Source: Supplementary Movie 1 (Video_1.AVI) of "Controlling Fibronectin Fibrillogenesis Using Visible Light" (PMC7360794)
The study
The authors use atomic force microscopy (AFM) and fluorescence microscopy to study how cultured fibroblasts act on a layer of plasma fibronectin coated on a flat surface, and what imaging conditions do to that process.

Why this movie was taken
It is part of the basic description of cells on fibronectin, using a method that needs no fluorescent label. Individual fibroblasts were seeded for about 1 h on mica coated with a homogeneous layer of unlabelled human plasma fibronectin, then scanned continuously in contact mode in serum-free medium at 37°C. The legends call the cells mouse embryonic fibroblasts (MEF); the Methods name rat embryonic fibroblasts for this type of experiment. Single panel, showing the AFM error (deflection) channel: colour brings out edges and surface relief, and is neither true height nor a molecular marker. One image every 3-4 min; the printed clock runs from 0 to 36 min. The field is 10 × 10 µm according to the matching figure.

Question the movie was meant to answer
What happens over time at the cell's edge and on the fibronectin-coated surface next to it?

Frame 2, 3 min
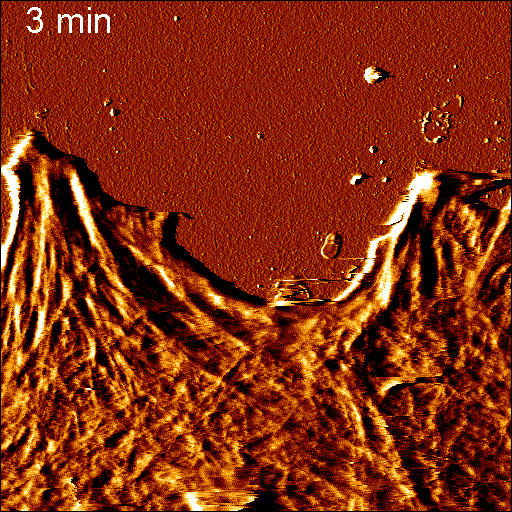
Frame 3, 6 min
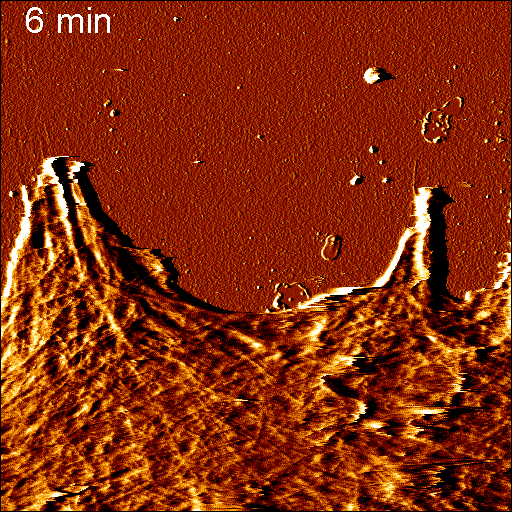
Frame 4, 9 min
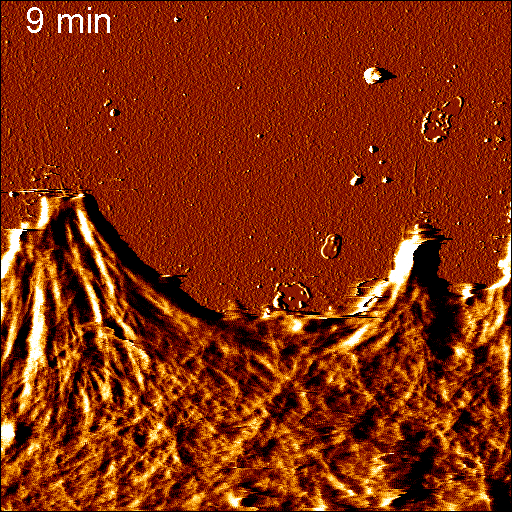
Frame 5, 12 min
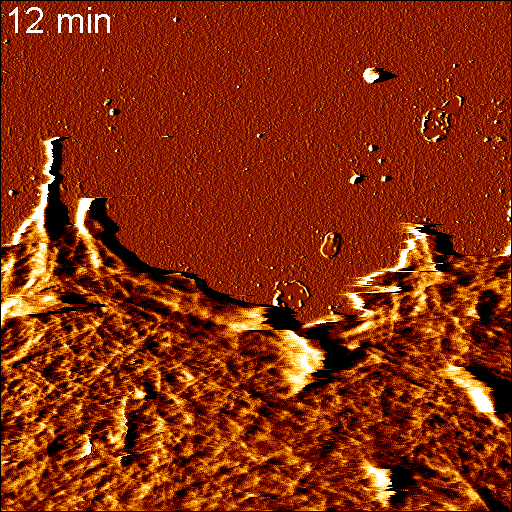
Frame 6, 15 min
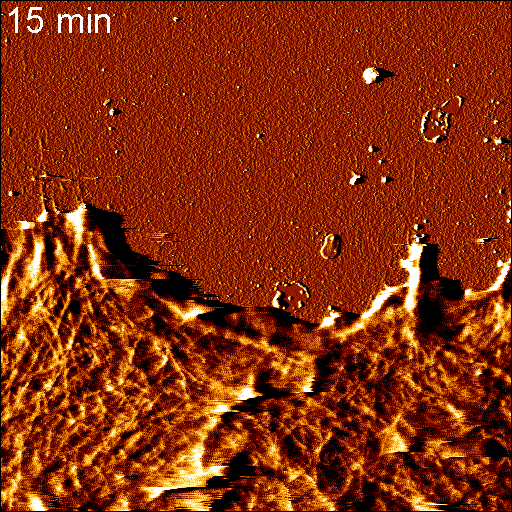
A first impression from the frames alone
The cell alternates between bundled and fine-meshed surface almost every other image, at the sampling limit. The surface behind the first projection shows thick, straight bundles at 3, 9, 21 and, less strongly, 27 min. It shows a finer criss-crossed mesh at 6, 12, 18 and 24 min; 15 min is mixed and the pattern weakens from 30 min. Edge gains at 12 and 18 min also fall on alternate images. This could be a real contraction-relaxation cycle of about 6 min, a faster cycle aliased by one image every 3-4 min, or an artefact. Contact-mode AFM commonly reverses its slow scan direction between images, so the tip would enter the cell from the coating in one and from the cell body in the next, pushing the cortex and edge differently. The notes read the pattern as pulsing actomyosin tension without considering this. If it is real, tension and cortical architecture switch together; if not, the pulsing claim falls.

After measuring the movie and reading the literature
Pulsing cell surface is a scanning illusion
In this one movie of one cell, the surface seems to switch between thick bundles and a fine mesh in alternate images because the microscope probe scans alternately down and up over a surface that is itself sliding back into the cell, so one image is stretched and the next is squashed.

The decisive experiments cannot be run on this file: there are no scan-direction flags, no fixed or myosin-inhibited cell, and no second usable AFM series. What follows is one cell in one movie.

The first reader saw the cell surface switch between straight bundles and a fine criss-cross in alternate images, and asked whether this was pulsing tension or a scanning artefact. The switch is in the pixels, and it is best explained as a scanning artefact, though probably not the tip pushing the reader proposed.

In frames 1-11, in three overlapping fixed boxes, all 5 even frames have steeper texture than all 6 odd frames (p=0.004). In a box following the projection the difference holds but the groups overlap. Horizontal correlation length is unchanged.

Scan direction can be recovered from the images, because the border where the probe turns round is imaged twice almost at once. Top coating rows align sideways within pairs 1-2 to 9-10 (5 of 5). Bottom cell rows match only within pairs 2-3 to 10-11 (5 of 5). Even frames therefore scan down and odd frames up.

At 5 of 5 bottom turnarounds the cell texture returns squashed vertically, to 0.50-0.65, while the coating is unscaled at its own turnaround. The estimator recovers known values in synthetic flow and finds none where there is none. A surface moving toward the cell body at about 0.21 of scan speed gives 0.65. Correcting every frame for that flow removes the difference between even and odd frames in all three boxes (p 0.18-0.79), and an unchanging synthetic mesh reproduces the measured contrast. No alternating change in architecture is needed.

Some results do not fit neatly. Frame 6 is over-corrected; two turnarounds match weakly; 4 of 28 well-matched strips show no compression; a slow trend with time remains. The probable order slip after frame 11, where texture follows direction rather than frame number, is a single event and frame 12 is intermediate. Edge jumps at 12 and 18 min do not recur in every up-scan and stay unexplained.

The inferred speed, 0.5-1.1 um/min, lies within reported fibroblast lamellum flow. That actin carries the mesh, and that the tip does not drive it, are untested.

Figs 1 and 3, the supplement and the Movie 1 and 3 text do not mention the alternation or the flow. Up/down distortion is established for sample drift; only its use on a living surface is left. Pulsing claims from this movie should be dropped unless one-direction scanning revives them.

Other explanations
1. Real contraction-relaxation cycle of about 6 min. FOR: period fits. AGAINST: it would have to lock to scan direction for 11 images and mimic the stretch predicted from turnaround strips; probable slip after frame 11 follows direction, not odd/even. About 0.02.
2. Faster cycle aliased by sampling. Same objections. About 0.01.
3. Tip pushing or dragging the cortex (the first reader's artefact). FOR: contact mode; tears and streaks in cell and edge. AGAINST: constant drag predicts an offset at turnaround, while 5 of 5 pairs show a scale change with 0-2 px offset at 30-row depth; pushing along the scan should distort both directions alike. Not excluded as a contributor without fixed cells or force variation. About 0.08 as main cause.
4. Drift or piezo creep. FOR: small alternating shear in the coating. AGAINST: coating scale 0.95-1.05 where the cell is 0.50-0.65. Under 0.01.
5. Trace/retrace swap or display scaling: shading of fixed particles keeps its sense in every frame. Ruled out.
6. Genuine architectural change on top of the artefact, for example frame 6 and the trend with time. Not excluded; it explains residuals, not the alternation.

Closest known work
PMC10760460 (unDrift, opened), nearest: two consecutive SPM images with opposing slow-scan directions are distorted differently by drift, and the difference gives velocity. Same geometry; there the whole sample drifts, here the coating is still and only the cell moves. 
PMC2535565 (opened): retrograde flow in spreading cells including REF-52; lamellum 0.05-2.5 um/min, which contains my inferred 0.5-1.1; optical, no AFM. 
PMC11465173 (opened): live-cell HS-AFM of actin orientation; passages found mention scan noise, no flow-distortion correction. 
PMC13289718 (abstract only): rolling-shutter distortion in scanning instruments. 
Gudzenko and Franz 2015, the authors' earlier AFM assay, was not found or opened. 
What is left as new is only the application: reading cell-surface flow from up/down AFM pairs. No such paper appeared in seven searches of open PMC titles and abstracts.

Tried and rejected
Automatic cell masks failed in several frames, so a check indices were dropped for fixed boxes. Two edge segmentations failed; the third works except at 24 min and includes some particles. Single-dot tracking was noisy, replaced by band registration. Deeper strips in a check gave scale 0.30 for pair 2-3, the search floor. Patch tracking with a pre-shrunk template is biased and its control ratios overlap; only match counts (46-115 vs 10-26) are informative. Single strips are noisy in pairs 2-3, 6-7 and 10-11. Bottom-edge matching fails for 11-12 and 12-13 (0 of 7 strips each), as the inferred order predicts, so it gives no flow there. Video 3 was inconclusive.

